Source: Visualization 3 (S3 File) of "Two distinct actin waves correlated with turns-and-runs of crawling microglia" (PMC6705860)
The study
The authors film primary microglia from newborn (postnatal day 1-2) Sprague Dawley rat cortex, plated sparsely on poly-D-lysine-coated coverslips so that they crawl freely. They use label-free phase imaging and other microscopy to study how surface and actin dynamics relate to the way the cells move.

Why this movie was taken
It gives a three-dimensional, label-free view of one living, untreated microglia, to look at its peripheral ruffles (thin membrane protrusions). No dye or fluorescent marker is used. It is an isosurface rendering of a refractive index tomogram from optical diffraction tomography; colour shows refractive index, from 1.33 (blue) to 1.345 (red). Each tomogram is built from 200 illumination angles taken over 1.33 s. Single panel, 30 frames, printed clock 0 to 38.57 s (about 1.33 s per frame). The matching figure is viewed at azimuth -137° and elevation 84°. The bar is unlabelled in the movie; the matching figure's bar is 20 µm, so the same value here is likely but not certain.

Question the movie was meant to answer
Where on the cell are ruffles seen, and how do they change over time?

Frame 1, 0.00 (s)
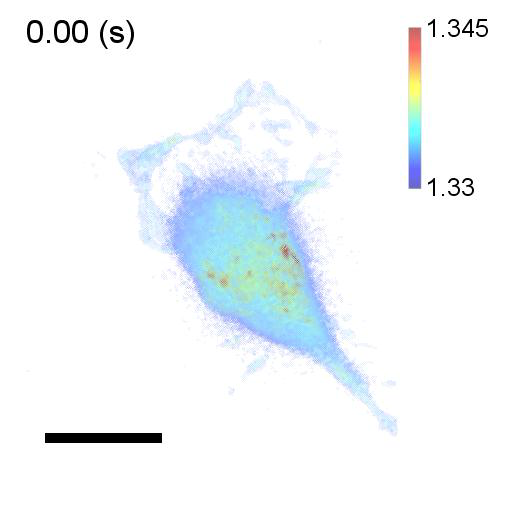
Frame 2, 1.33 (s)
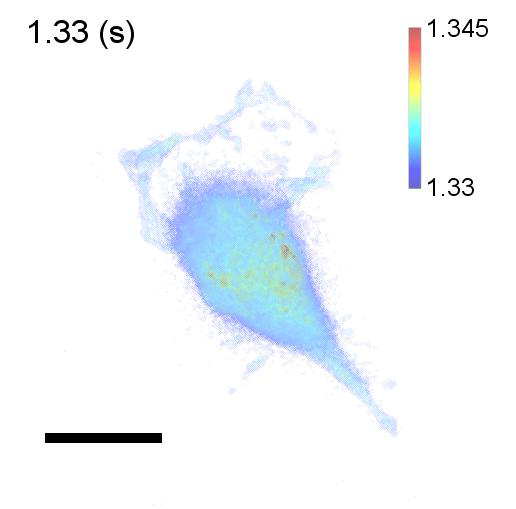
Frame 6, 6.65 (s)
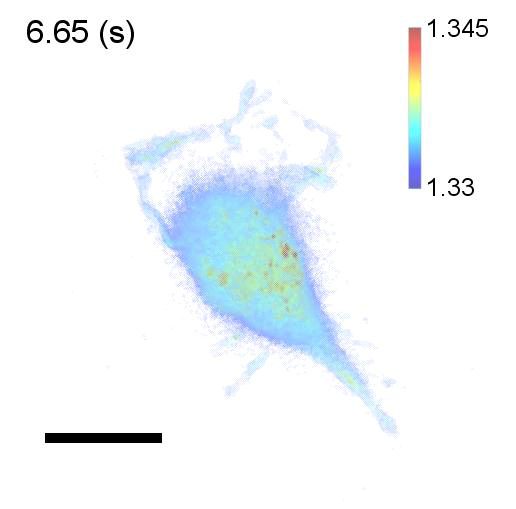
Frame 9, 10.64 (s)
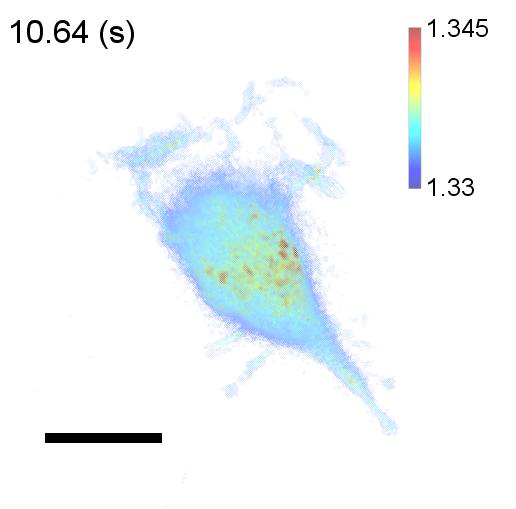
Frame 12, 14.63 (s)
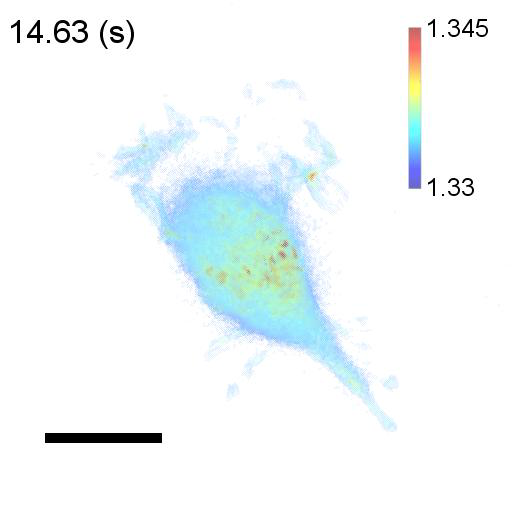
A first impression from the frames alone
The continuous front rim thins away at the apex while folds persist at the two corners. Seen: the raised rim spans the whole broad end at the start. The apical prongs shrink to one finger, then a faint arc and scattered slips, and little remains at the apex by the end, while both corners still carry dense folds. The loss is progressive and is not tied to the baseline dips. Inference: one broad protrusive front may be splitting into two competing domains, as front splitting does in other crawling cells before a turn. The apical sheet could instead have flattened onto the glass and dropped below the rendering threshold. These two readings imply opposite things, less protrusion or better-attached protrusion.

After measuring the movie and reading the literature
Raised front rim clears centrally, persists at corners
In one crawling rat microglia, the raised folds at the middle of its broad front disappear over about 25 seconds while folds remain at both corners, but this rendering cannot show whether the flat front sheet itself is gone.

First, what could not be tested: the raw tomogram, side views, an actin signal and any later turn are unavailable, so the cause is untested. What follows is one cell, one event, 38.6 s.

At the start a thin raised rim runs from the left corner of the broad end, through two prongs at the apex, towards the right corner. By the end the apex is almost empty and folds remain at both corners. Rendered signal in an apical box falls from 1584 pixels to 68 at frame 15 and close to zero from frame 20, with small returns at frames 25 and 27. The left corner gains about 30%; the right rises to frame 9 and then declines. Three thresholds agree, body brightness does not explain it, and the cell's rear does not drift. A wider apical sector at the highest threshold shows no trend because it takes in part of the left finger. The left fold also swings upright and then breaks up, and total front signal is not conserved.

What the loss means is a separate matter. This rendering barely shows flat membrane: the band inside the rim is mostly white even in frame 1, as in the second tomogram movie and Fig 4C. In the height movie S2, one other cell, the apical sheet persists while its ruffles come and go. An empty apex here therefore means no raised fold, not no sheet. Bright frames do not reveal a sheet; their bands look like fringes. A flickering spot at the old arc was faintly present before the arc arrived, so it may be debris and is not used.

The most likely reading (about 60%, inferred) is that ruffling shifted along an otherwise continuous front, leaving a quiet apex for some two reported ruffle cycles. Front splitting (about 15%) and apical withdrawal (about 15%) remain open. No cleft is seen, and apex and corners do not see-saw from frame to frame, though shared flicker weakens that test. None of four other movies opened shows the same event; only S2 is fast enough, and its apex goes from quiet to active.

The source paper says ruffles occupy part of the front, move back and forth and bias turns. Its only picture of this cell, Fig 2D, is one still with the left corner circled. The same group reported front splitting in these microglia (PMC3110194), and neutrophil-like cells split at obstacles (PMC10150694). What is left as new is narrow: in one cell, the apical rim clears while both corners stay active. A lower-threshold volume with side views would show whether the sheet remains; minutes of film would show whether a corner wins.

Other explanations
A. True front splitting into two competing domains, about 15%. For: two separated active corners; frequent front splitting in primary rat microglia (PMC3110194). Against: 0 of 30 frames show a cleft, though flat sheet is invisible; no turn is filmed; and frame-to-frame changes show no see-saw: apex-left r +0.47, apex-right +0.35, left-right +0.59. Shared baseline flicker pushes these positive, so this is a weak test.
B. Withdrawal or folding back of the apical front without a split, about 15%. For: highest rendered point in the middle band goes from y 80 to about 120 (f17-22) and about 150 (f26-30). Against: that measure follows threshold crossings, not the cell edge.
C. Threshold or baseline artefact alone, about 10%. For: bright f25 and f27 partly restore apical signal; the paper gives no isosurface threshold. Against: no correlation with body brightness, three thresholds agree, and the left corner rises meanwhile.
The reader's 'better attached' reading fits the best explanation but attachment was not measured.

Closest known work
Nearest: PMC6705860 (source, opened): same cell; part-front, side-to-side ruffling that biases turns. Left as new: the apex empties over about 25 s while both corners stay active, in one cell.
PMC3110194 (opened by passages): same group, primary rat and MG5 microglia; broad ruffling fronts and 'frequent front splitting events' giving turns near 90 and 180 deg (Fig S3A, not viewed). Differs: trajectory study, no ruffle detail.
PMC10150694 (opened by passages): HL60 neutrophil-like cells split their front at channel bifurcations and one front retracts late. Differs: obstacle-imposed, Cdc42 reporter.
PMC2668753, PMC2920832, PMC3310873, PMC3305346 (not opened, search abstracts only): Dictyostelium pseudopod splitting, alternating extension, or curvature waves.

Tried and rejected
Drift: rejected. Baseline or threshold alone: not supported at three thresholds or against body and rear-halo signal. Hidden sheet revealed in bright frames 13, 16, 25, 27: bands overshoot the outline and look like fringes, not used. Persistent spot at the old apical arc as proof of a remaining edge: withdrawn, since it was faintly there in 5 of 7 frames before the arc. Transfer of apical material to the corners: front ink not conserved. Corner-against-apex competition: changes are positively, not negatively, correlated, with shared flicker as a confound. Topmost rendered point as cell edge: rejected.

